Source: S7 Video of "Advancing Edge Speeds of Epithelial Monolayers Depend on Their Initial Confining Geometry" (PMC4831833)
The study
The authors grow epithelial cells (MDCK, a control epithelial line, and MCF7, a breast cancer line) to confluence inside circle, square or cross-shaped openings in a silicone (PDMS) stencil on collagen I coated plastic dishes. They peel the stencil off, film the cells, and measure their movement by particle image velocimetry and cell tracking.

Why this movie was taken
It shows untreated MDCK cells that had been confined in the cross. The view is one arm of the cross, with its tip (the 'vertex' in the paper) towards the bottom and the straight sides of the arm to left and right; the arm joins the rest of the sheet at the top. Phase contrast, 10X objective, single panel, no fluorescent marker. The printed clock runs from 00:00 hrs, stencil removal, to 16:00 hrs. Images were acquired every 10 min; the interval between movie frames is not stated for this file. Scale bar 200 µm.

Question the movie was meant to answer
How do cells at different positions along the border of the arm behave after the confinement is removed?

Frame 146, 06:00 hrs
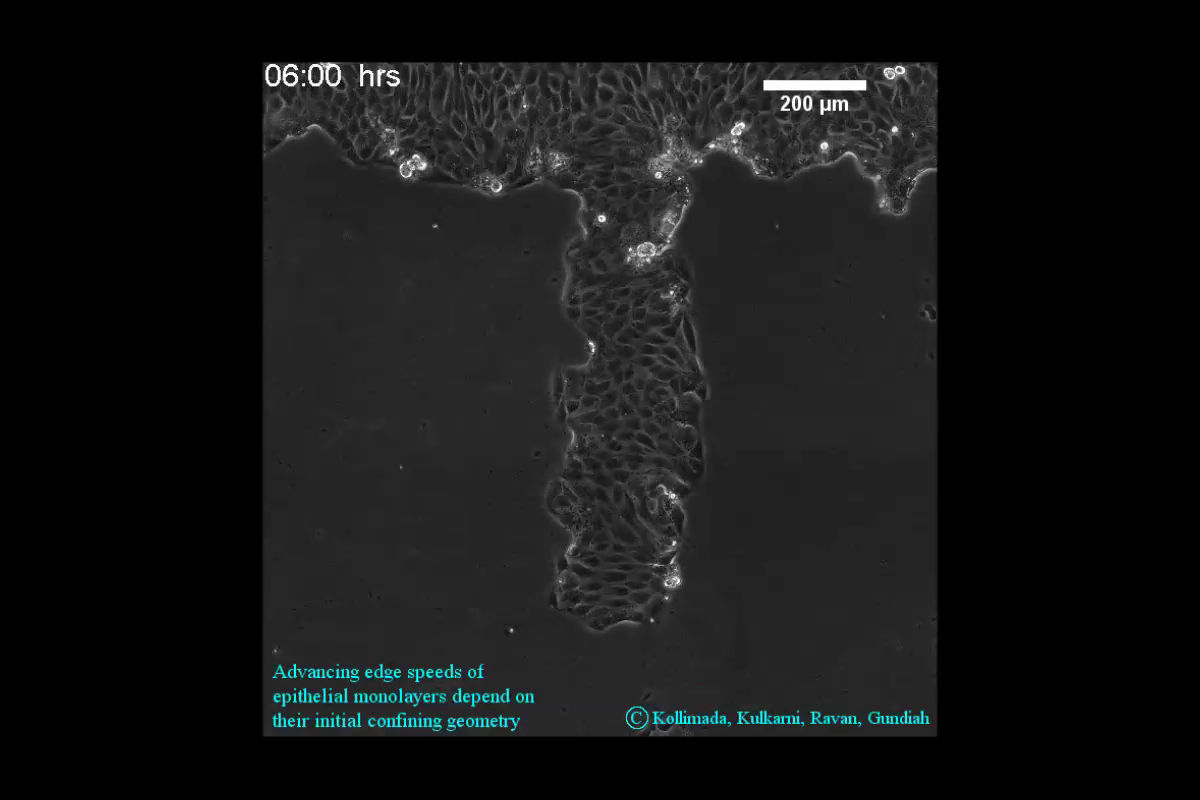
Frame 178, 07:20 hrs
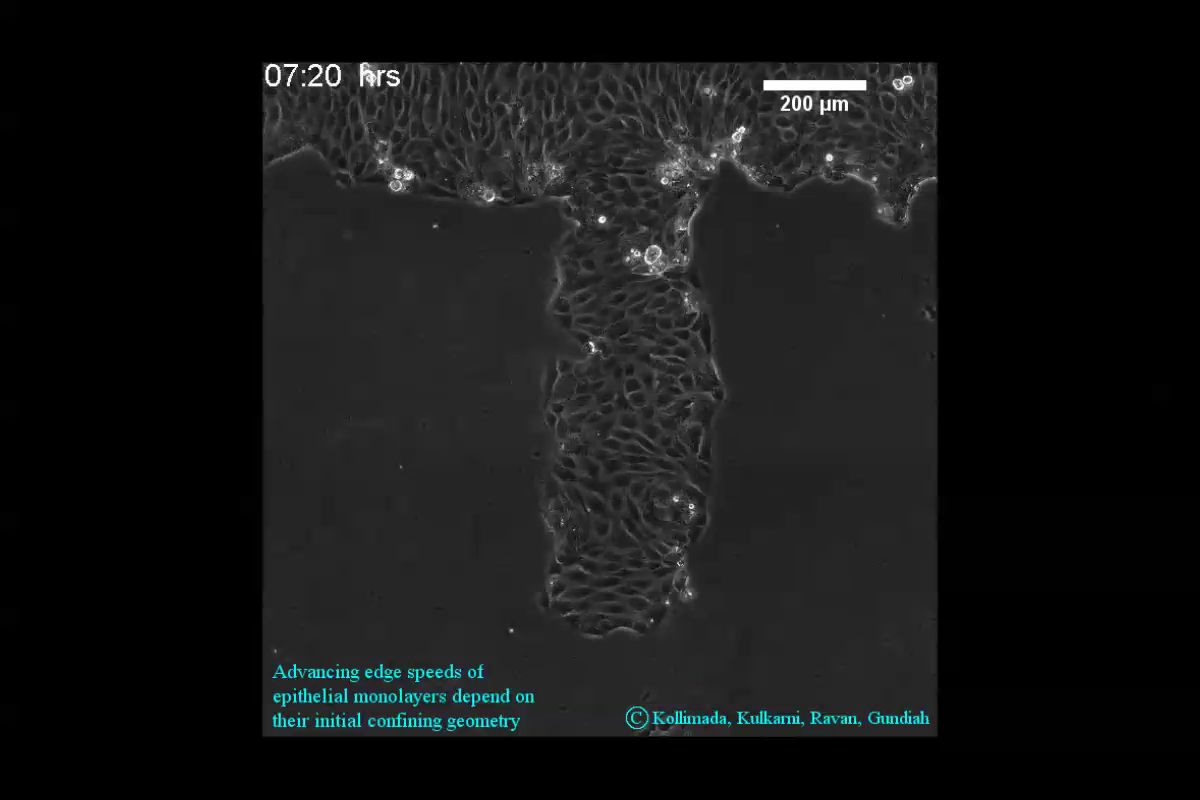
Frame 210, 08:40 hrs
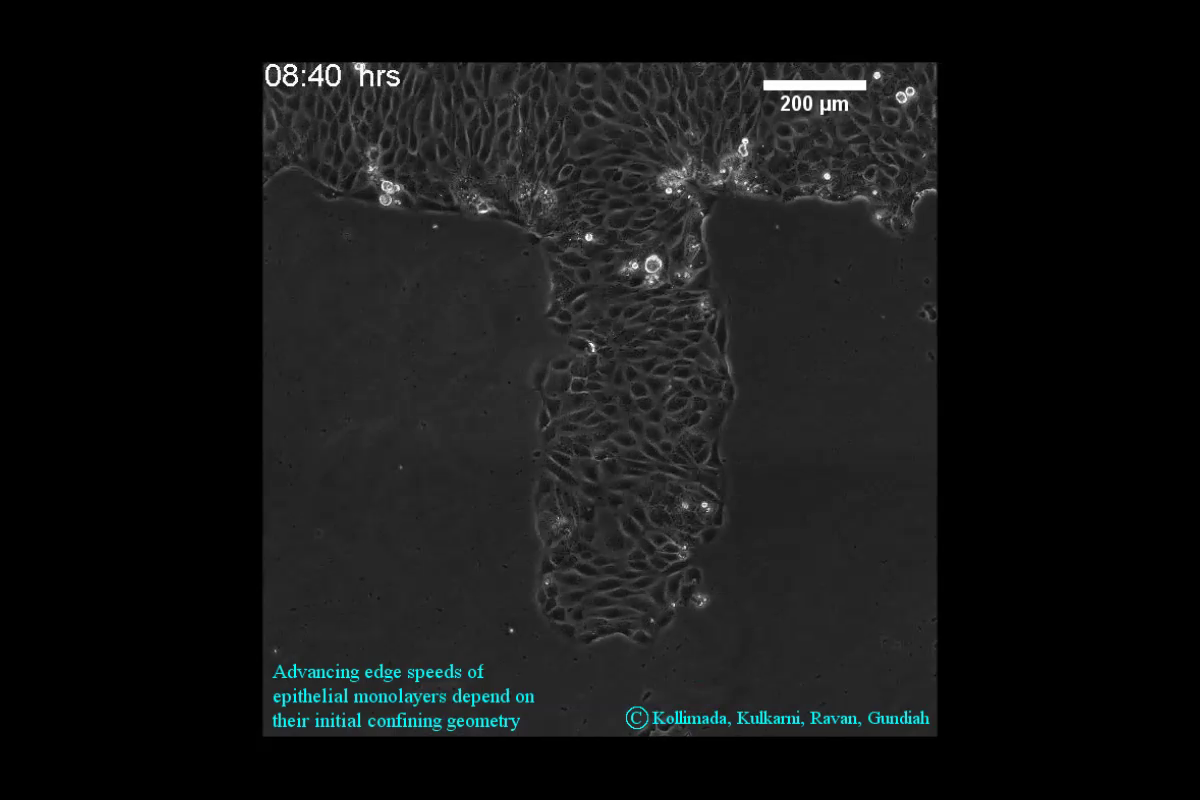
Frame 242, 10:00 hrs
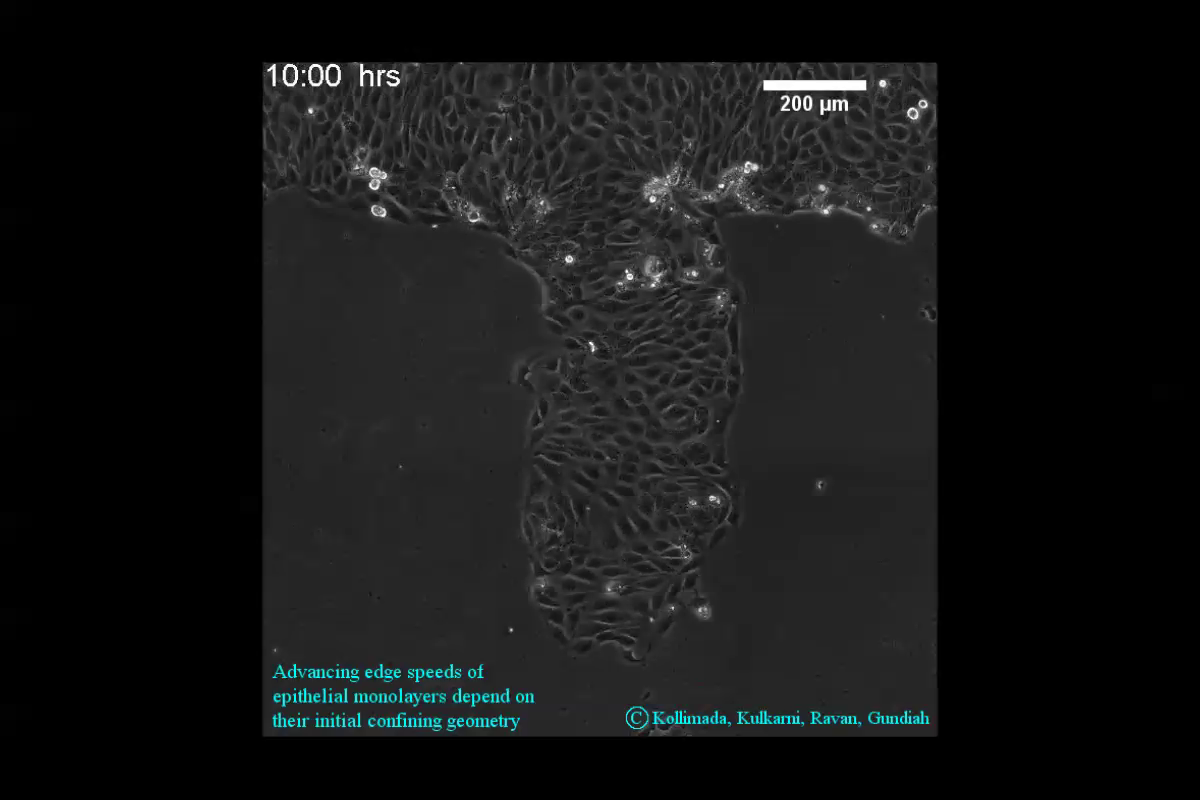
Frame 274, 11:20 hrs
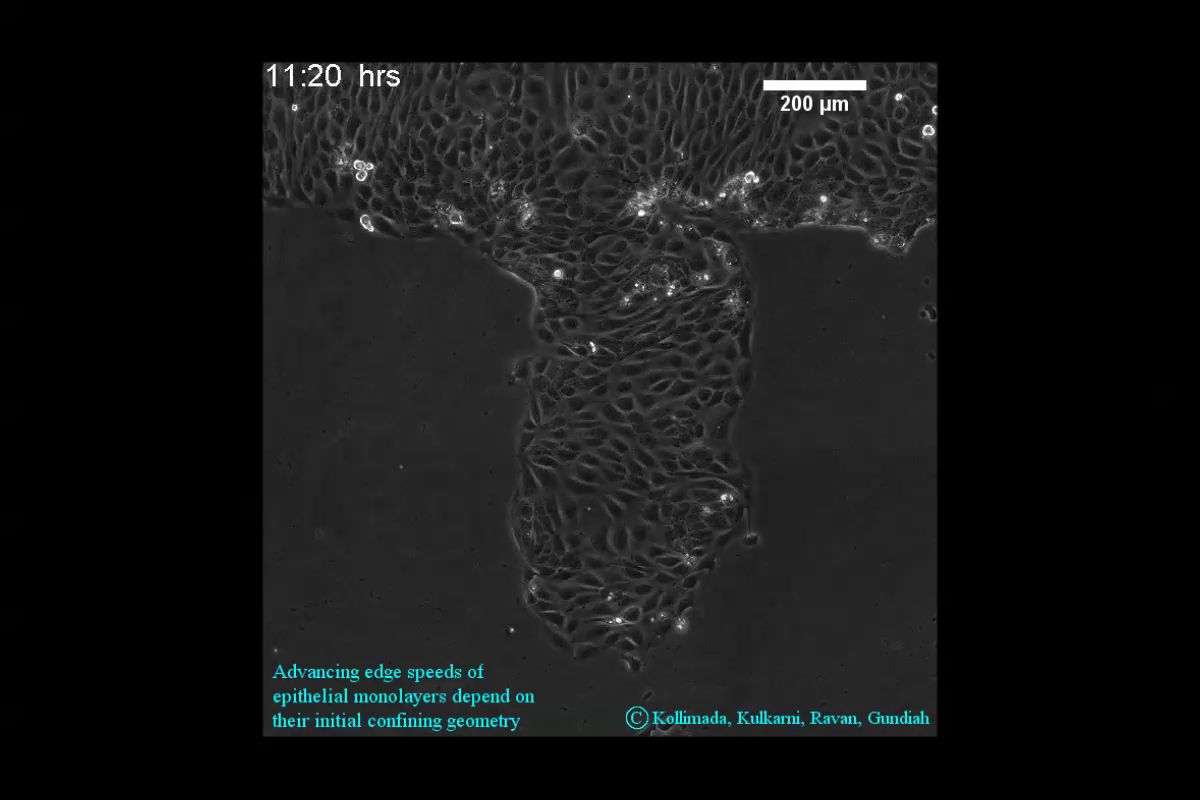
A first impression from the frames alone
The arm tissue shortens lengthwise as it widens, resembling convergent extension across the arm. Seen: between 06:00 and 16:00 the round refractile body near the base moves roughly 150 µm tipward, while the refractile remnant of the closed lower-right notch moves only about 60 µm tipward. Their axial separation falls from very roughly 535 to 450 µm while the arm widens greatly. Cells between them become narrow and elongated across the arm from about 08:40. Inference: inflow from the sheet meets a slow tip, and the tissue may accommodate it by rearranging or stretching sideways. This would be passive convergent extension driven by two lateral borders in cells that are not embryonic. Bodies on top of the sheet can slip, so the strain is provisional.

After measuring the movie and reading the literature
Cell strip compresses at its base while widening
In one filmed cluster of kidney epithelial cells, tissue at the base of a released narrow strip shortened by about a quarter while it spread sideways and then partly recovered, but its area grew, so this looks like uneven spreading rather than true convergent extension.

What could not be tested comes first: neighbour exchange, division and force were not measured, and there is only one untreated MDCK cluster. So a mechanism is inferred, not shown.

Between 6 and 16 hours after release, a narrow arm of MDCK cells widens greatly. The first reader saw two bright bodies draw closer along it and asked whether this resembled convergent extension. The bodies do move as described, about 151 and 50-60 µm tipward, closing from about 543 to 441 µm. Slippage is not the cause: cell-texture velocimetry with debris windows removed shows shortening too, and the method recovered known strains.

The shortening is uneven. Base tissue fell from 272 to 200 µm by 12:40, in 9 of 9 tracked columns and by at least 20% in 7 of 9. It then recovered to 226 µm, and by 16:00 only 4 of 9 columns, all on the left, were at least 19% shorter. The distal mean barely changed (272 to 267 µm), but 3 left columns lengthened and 6 shortened, so late shear is present. Whole-arm shortening is only 7-14%, less than the bodies suggest.

The flow explains the early part. From 06:00 to 10:00 the sheet enters the base at nearly 7 px per interval, and speed drops below 1 px about a third of the way along. It stalls there rather than at the slow tip. A particle stuck to the substrate sits at that level on the left and may contribute by pinning.

This is not ordinary convergent extension. Area grew 1.3 to 2 fold in 5 of 5 zones over ten hours, and lateral stretch dwarfs axial shortening. Cell elongation explains about a quarter to two fifths of the shear at the base and nearly two thirds in the middle. The remainder should be rearrangement or division. Tip cells are elongated across too, without shortening.

Other movies give weak support. The second arm in S6 shortens in 3 of 3 zones by 12:40 but 2 of 3 by 16:00, with a vortex; one S6 zone of this same arm shows no shortening. MCF7 in S5 shortens at its base, at low confidence. Blebbistatin in S9 hardly widens and its lower part keeps its length, but its tip shortens and the junction is out of view.

The source plots velocities and speeds and mentions alignment, not strain. The nearest opened paper already splits growth from extension-contraction in epicardial sheets. What remains new is the location and geometry, in one cluster. Nuclear and membrane labels with frequent imaging, in several clusters, would decide it.

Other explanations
1. True convergent extension by intercalation over the whole arm, about 7%. For: tissue shear exceeds cell-shape change at the base. Against: area not conserved, distal mean length unchanged, neighbour exchange unscored.
2. Debris slipping on the sheet, about 3%. Against: debris-free PIV shortens too.
3. Pinning by the substrate-stuck particle at about (590,345), which never moves, really holding the tissue or biasing PIV toward zero, about 8% as the full cause. For: the left columns nearest it shorten most by 16:00. Against: at 12:40 columns x 630-650, 40-60 px away, shorten 21-31%; but x 660-670 only 7-9%. Debris-window removal reduces the PIV bias but cannot exclude physical pinning.
4. Rotation or shear from late vortices, about 12% as the main cause. For: left-right differences at 16:00 and the oblique pair of bodies. Against: minor principal stretch at the base is already 0.77-0.81 for 06:00-10:00.

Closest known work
PMC13404738 (preprint, passages opened), nearest: MEC1 epicardial sheets closing millimetre gaps; splits PIV strain into area growth and extension-contraction 'similar to convergent extension', attributed to cell elongation and intercalation. Same: growth plus anisotropic strain in a cultured sheet. Differs: circular inward gap, MEC1 cells, growth-driven compression. It says tissue-scale extension-contraction had not been observed in small gap closure. Left as new here: the strip-base location in MDCK, in one cluster.
PMC4831833 (source, opened): same movies; speeds, alignment, vortices, not strain.
PMC7498264 (abstract only): freely expanding epithelia with vortices and density patterns; no cross or strip in the abstract.
PMC4962098, PMC5688140 (abstracts only): migration under confinement or in tubes.
MDCK flow past obstacles analysed as a viscoelastic liquid is recalled from memory; the search did not find it.

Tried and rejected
TV-L1 optical flow was too slow (6 of 24 intervals), replaced by normalised cross-correlation PIV. Arm-width masks were unreliable late (area fell) and are not used. The bottom drift window returned zero because it contains the printed caption; side windows were used. Whole-arm cell shape before 06:00 used small windows including edges and is not relied on. Neighbour exchange, cell counts and division orientation were not scored: phase contrast at 40 min does not support it reliably.

